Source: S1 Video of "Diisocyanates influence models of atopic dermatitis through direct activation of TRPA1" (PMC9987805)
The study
The authors use mouse dermatitis models and cultured cells to ask whether toluene diisocyanate (TDI), an air pollutant linked with atopic dermatitis, acts on the host through the ion channel TRPA1.

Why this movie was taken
To follow calcium in cultured Schwann cells (called Schwann neurons in the caption) given TDI, with or without the TRPA1 inhibitor HC030031 (HC). Cells are loaded with Fluo-4 AM (green, brighter when calcium rises) and imaged live on a confocal microscope. Three rows: A, TDI alone; B, HC 30 min before TDI; C, HC 30 min before and again immediately before TDI. Right: the cell images. Left: fluorescence plots (grey, individual ROIs; black, average), already complete in the first frame, with different y-axis ranges. Green arrows mark TDI, the red arrow marks HC, red bars mark HC pretreatment. Plot time axes run from 0:00:00 to 5:00:00, labelled 'Sec.'; the unit is unclear and the cell images carry no clear clock. The TDI dose shown is not stated. Scale bars are present but hard to read.

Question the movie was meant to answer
Does TDI change calcium in these cells, and does HC alter any response?

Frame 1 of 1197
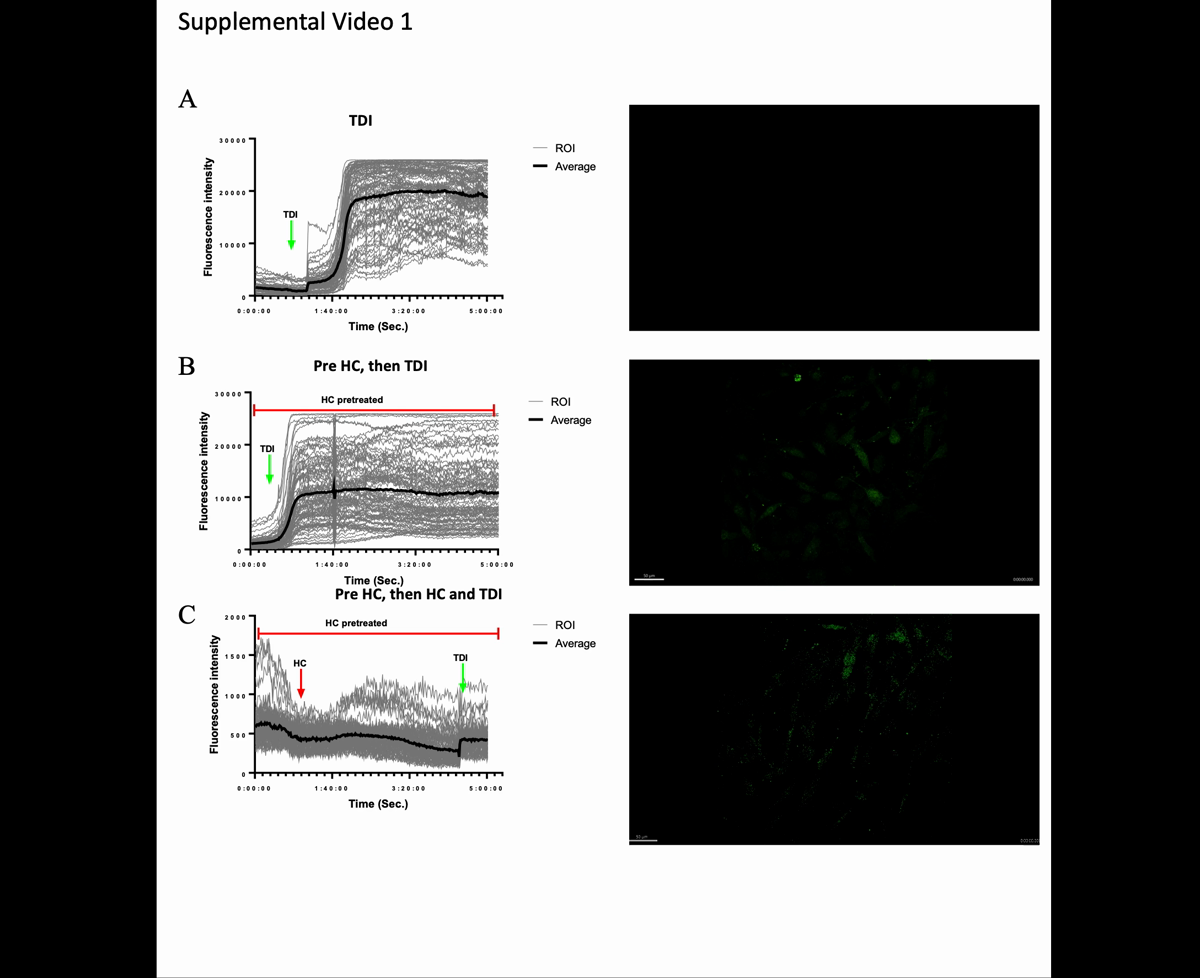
These cultured Schwann cells, the glia that ensheathe peripheral axons, are mostly at rest, holding cytosolic calcium low before any visible response to TDI. In cells generally, pumps and exchangers keep cytosolic calcium near 100 nM against a roughly 10,000-fold gradient, so opening even a few calcium-permeable channels raises it quickly. TRPA1 is one such channel: in other work, electrophiles open it by modifying cysteines on its cytoplasmic side, and Schwann cells have been reported to express it. TDI's reactive isocyanate groups could act this way, and HC030031 should then blunt the entry. Stores or membrane damage could also raise calcium.

In row B, Fluo-4 is faint in spindle-shaped and polygonal cells; a few are brighter, including a small rounded one that may be stressed or simply loaded with more dye. Row C cells show weak, speckled signal, perhaps dye held in organelles. Row A is blank, which cannot be read as low calcium.

The finished plots preview large, sustained rises in A and B, with a lower average in B, and only a small step in C on a much smaller scale. Many traces in A, and some in B, flatten at one ceiling, so their peaks are probably underestimated. C is followed only briefly after TDI.

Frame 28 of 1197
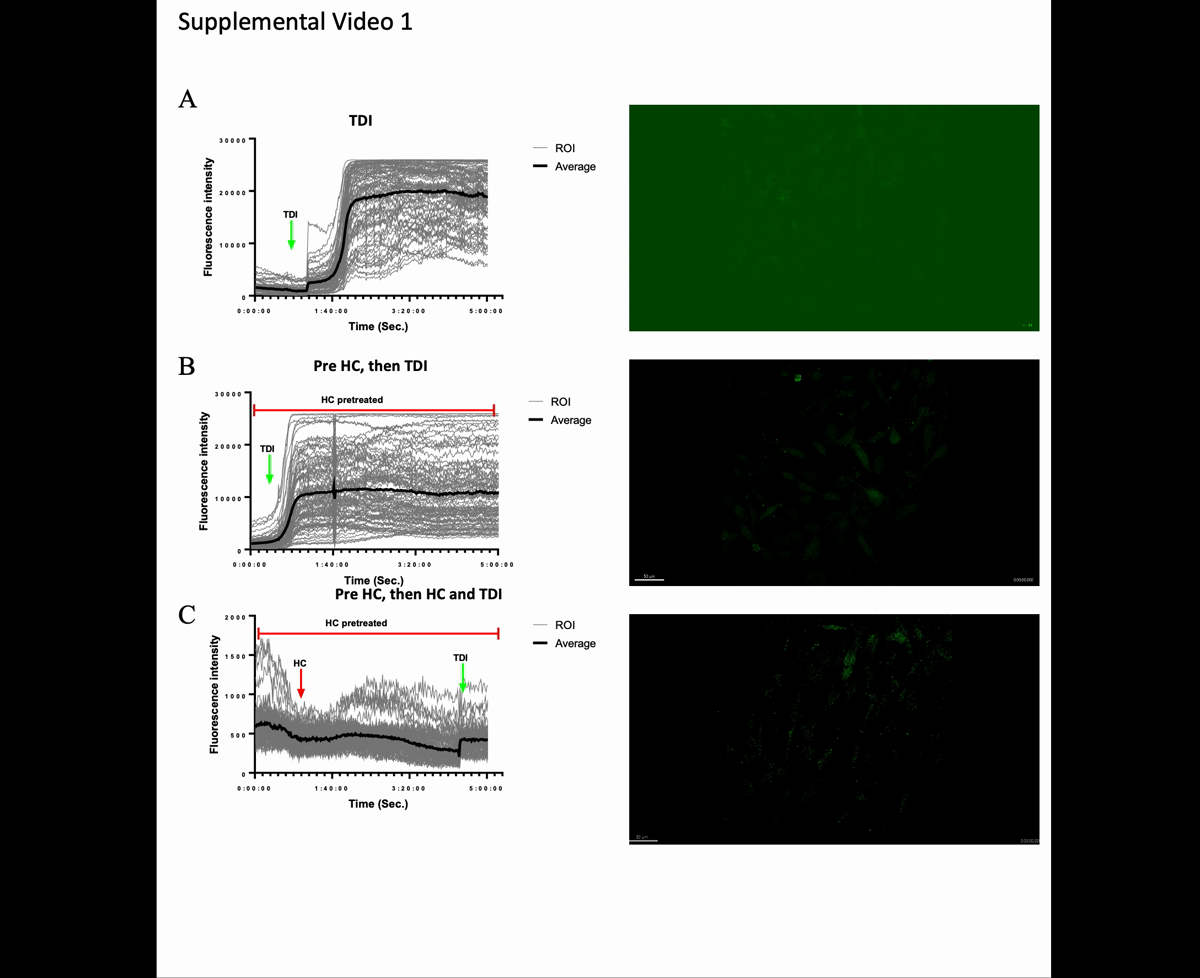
The Schwann cells show no calcium response yet. In row B, the same spindle-shaped and polygonal cells keep their faint Fluo-4 signal, and the small rounded cell is still the brightest, so no transient or spreading wave is visible. Row C's weak speckles also hold their pattern. This fits resting cells whose pumps are matching a small calcium leak. It is weak evidence for a stable baseline, though, because the barely legible clocks in B and C still seem to read zero and little real time may have passed.

Row A's sudden, even glow is probably a video-display fault rather than calcium entry: it fills the whole panel, cell-free margins included, whereas Fluo-4 responding to calcium should brighten individual cells. Faint cell-like patches show through, so cells are probably present, but their calcium cannot be judged. Nothing here yet tests TRPA1 or its block by HC.

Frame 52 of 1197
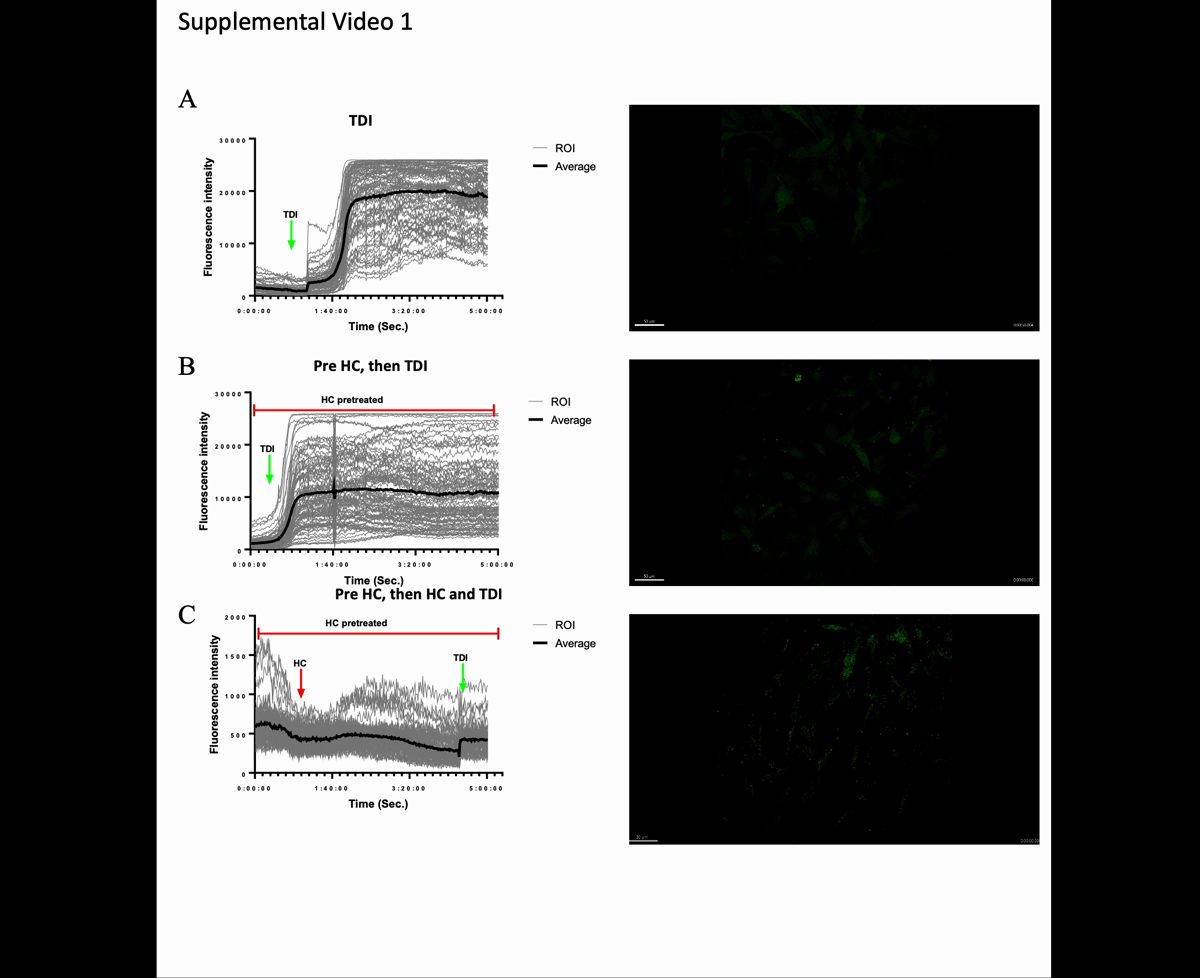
The TDI-alone Schwann cells in row A can now be read, and they look quiet. Spindle-shaped and polygonal cells with tapering processes carry faint Fluo-4 through the cell body, much like row B, and a star-shaped cell and an elongated one are only modestly brighter. Unequal dye loading or slightly different resting calcium could explain that spread; cells toward the lower edge are almost invisible, probably because they lie out of the focal plane. The even glow has gone and left dim individual cells, which supports the earlier reading of a display fault rather than calcium entry.

Row A's barely legible clock appears to stand near 0:52, about five seconds after the TDI arrow on its plot. If arrow and clock are aligned, these cells are not a pre-TDI baseline but sit in the lag between the arrow and the first plotted step. Such a lag could reflect mixing, diffusion and the time needed to modify channels.

Rows B and C are unchanged, with clocks still apparently at zero, so their stillness probably means they have not started playing and says nothing about HC.

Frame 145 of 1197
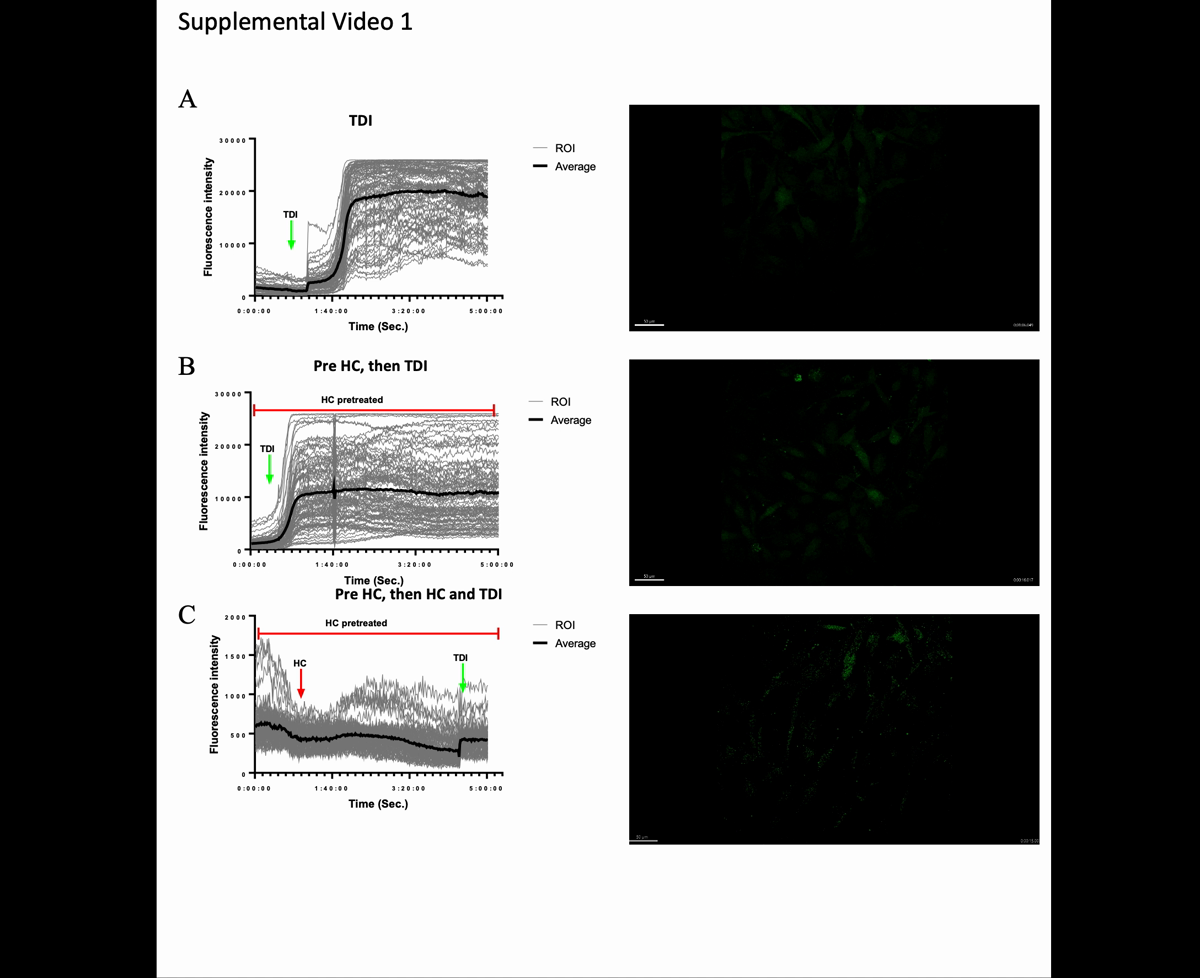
The HC-pretreated Schwann cells in row B are already drifting upward slowly before their TDI, while the TDI-alone cells in row A stay quiet. Rows B and C are now running. Over about 15 seconds row B's Fluo-4 rises by roughly a fifth to a quarter, in spindle-shaped and polygonal cells alike, and its clock, near 0:16, is still short of the TDI arrow at about 0:23. The faint start of the plotted average creeps up in the same way. Resting calcium could be edging up, from handling or HC itself, but a settling focal plane would look similar, so row B's baseline is not flat and later small rises need care. Nothing here shows block: if few TRPA1 channels open at rest, HC has little entry to remove.

In row A, the star-shaped and elongated cells keep nearly the same level, with no cell flashing and no rise passing between neighbours. If the plot arrow marks addition, about 20 seconds of TDI have produced no visible response yet.

In row C, speckles have rearranged along elongated cells. Moving dye-filled organelles or a small focus shift could explain this, and there is no clear cell-wide calcium rise.

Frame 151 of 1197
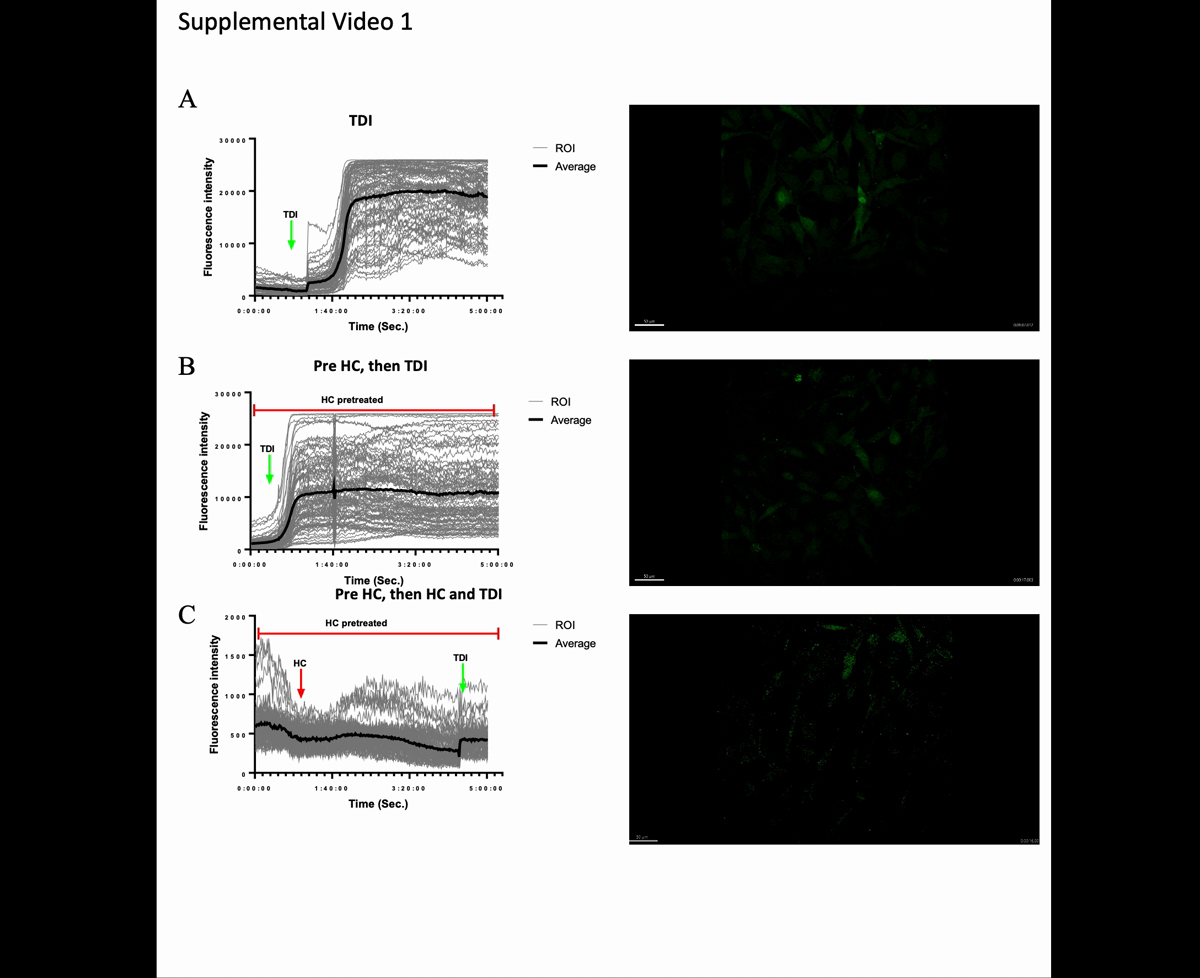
The TDI-alone Schwann cells change abruptly for the first time, but the focal plane through them probably moves rather than their calcium alone. Row A's mean Fluo-4 about doubles within roughly a second, matching the small step on its plot about 20 seconds after the TDI arrow. The change is uneven: cells near one corner barely brighten, while those through the centre and toward the opposite sides brighten strongly or appear where almost nothing was visible. Outlines change too. The star-shaped cell loses its spread arms and becomes a compact bright body, and long thin processes near the same corner fade from view. Cells could hardly withdraw flat processes that fast, whereas a plane that tilts or moves up from the substrate would drop them and bring thicker cell bodies into view. Adding fluid could cause this.

Some early calcium entry may be hidden in the step, but its size cannot be credited to TRPA1 or any other route. A gradual climb with constant outlines would be better evidence.

HC-pretreated cells in row B continue their slow pre-TDI drift, and row C shows only shifting speckles. Both precede their own TDI, so this contrast does not show block.

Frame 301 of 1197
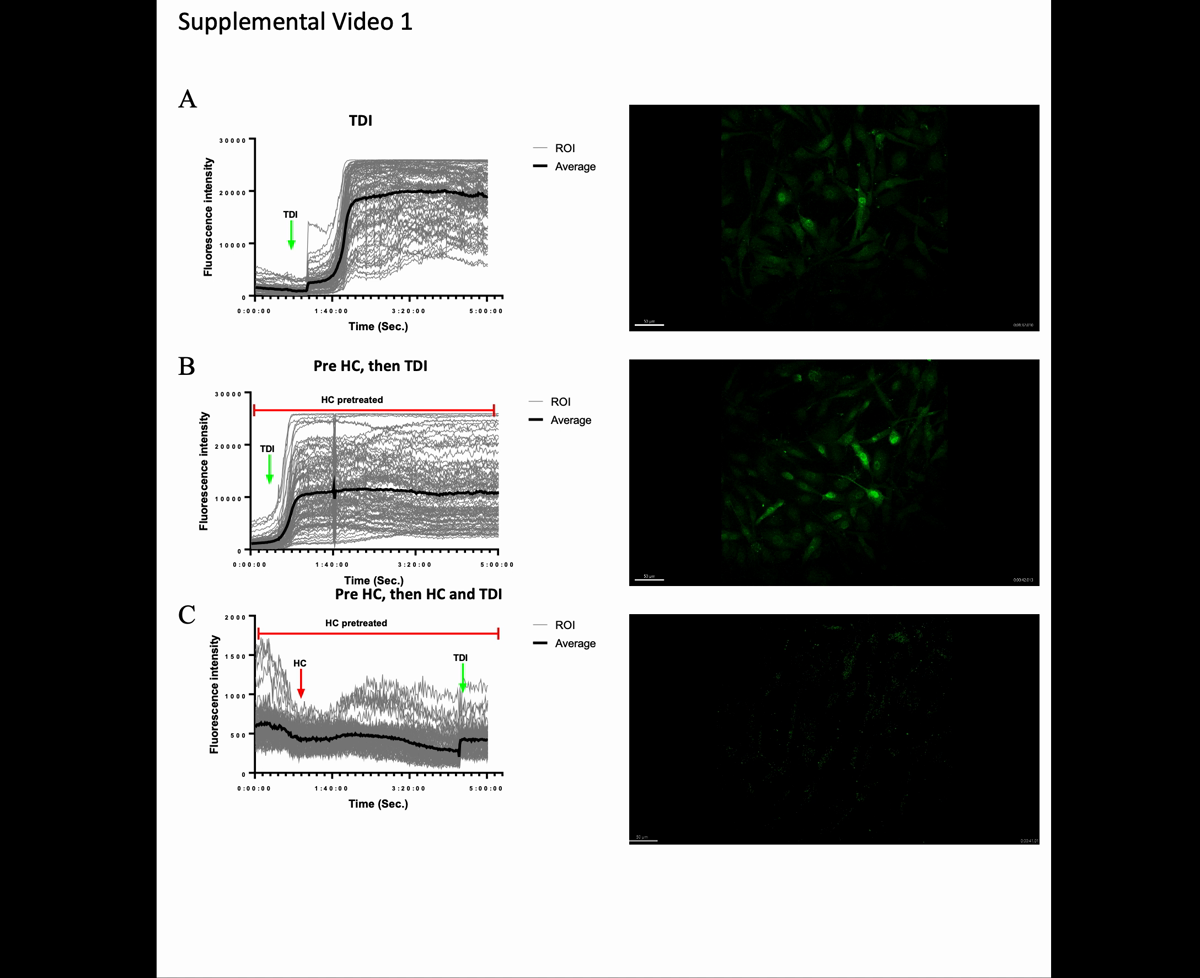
The HC-pretreated Schwann cells in row B now lose control of their resting calcium. TDI arrives within this interval on their plot, near 0:23. Fluo-4 was already creeping up, then climbs much faster from about 0:33, led by several already brighter cells and filling bodies and a long process, until row B's mean is more than four times its start. A small jump near 0:33, in which one side brightens while the opposite edge dims, is probably a slight tilt of the focal plane; the smooth acceleration that follows across most cells is not. Pretreatment alone has therefore not prevented a response. HC may have been washed out or diluted, or calcium may enter by another route; the images cannot separate these. The acceleration could reflect accumulating channel modification, potentiation of TRPA1 by low calcium (reported in PMC5362816), or store release. Most of the field rises within seconds without a travelling front.

With TDI alone, row A completes its abrupt step almost at once, then brightens slowly with constant outlines, still short of the plotted surge. That gentle climb is better evidence for calcium entry than the step was.

Row C's speckles fade, matching its falling early trace, before the second HC dose near 0:59. Bleaching, dye loss or focus drift could explain this, so it is not evidence of acute block.

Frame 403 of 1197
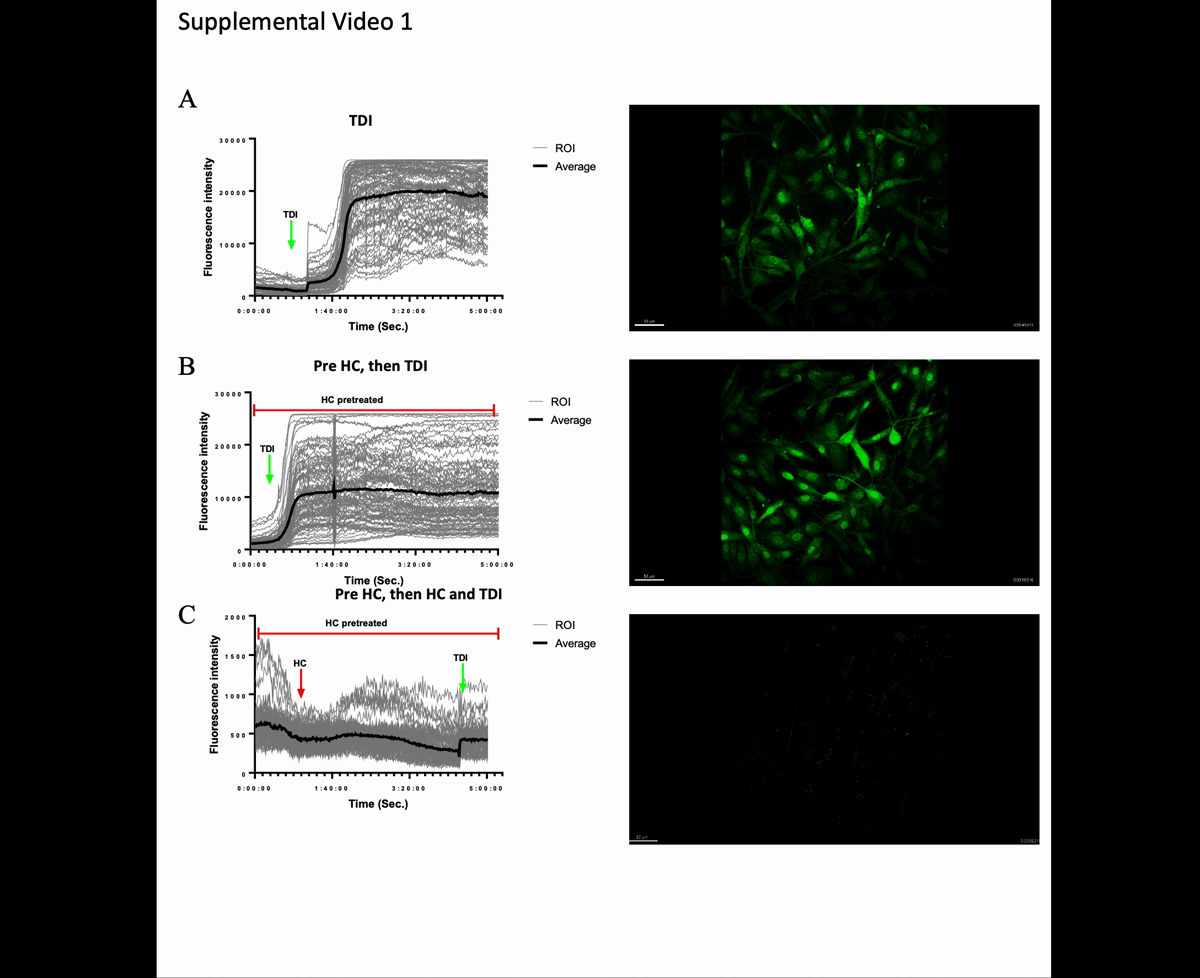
The Schwann cells given TDI alone now enter their large calcium rise. Row A brightens slowly at first, then accelerates through bodies and processes across the field, reaching cells that had been dim, while the star-shaped cell fills in strongly. Its mean more than doubles over about 17 seconds while cell outlines stay in place, which a focus shift would not produce, so this gradual climb is convincing calcium entry or release even though the earlier abrupt step is not. The shared acceleration suggests influx, perhaps boosted by store release, is outrunning the pumps.

HC-pretreated row B cells surge earlier in the interval, reaching half their rise near 0:48, about 25 seconds after their arrow, then slow toward a plateau. Several nuclei are first outlined by a brighter rim and then become bright oval centres, as expected if calcium spreads from cytosol into the nucleoplasm, although Fluo-4 itself can be brighter there. The plateau could mean that entry and extrusion now balance; only the brightest cells are saturated. B's lead over A does not show that HC enhances the response, since TDI arrives earlier on B's plot and its delivery may differ.

Row C dims further, at about the time of its second HC dose and still before TDI, so it cannot yet test block.

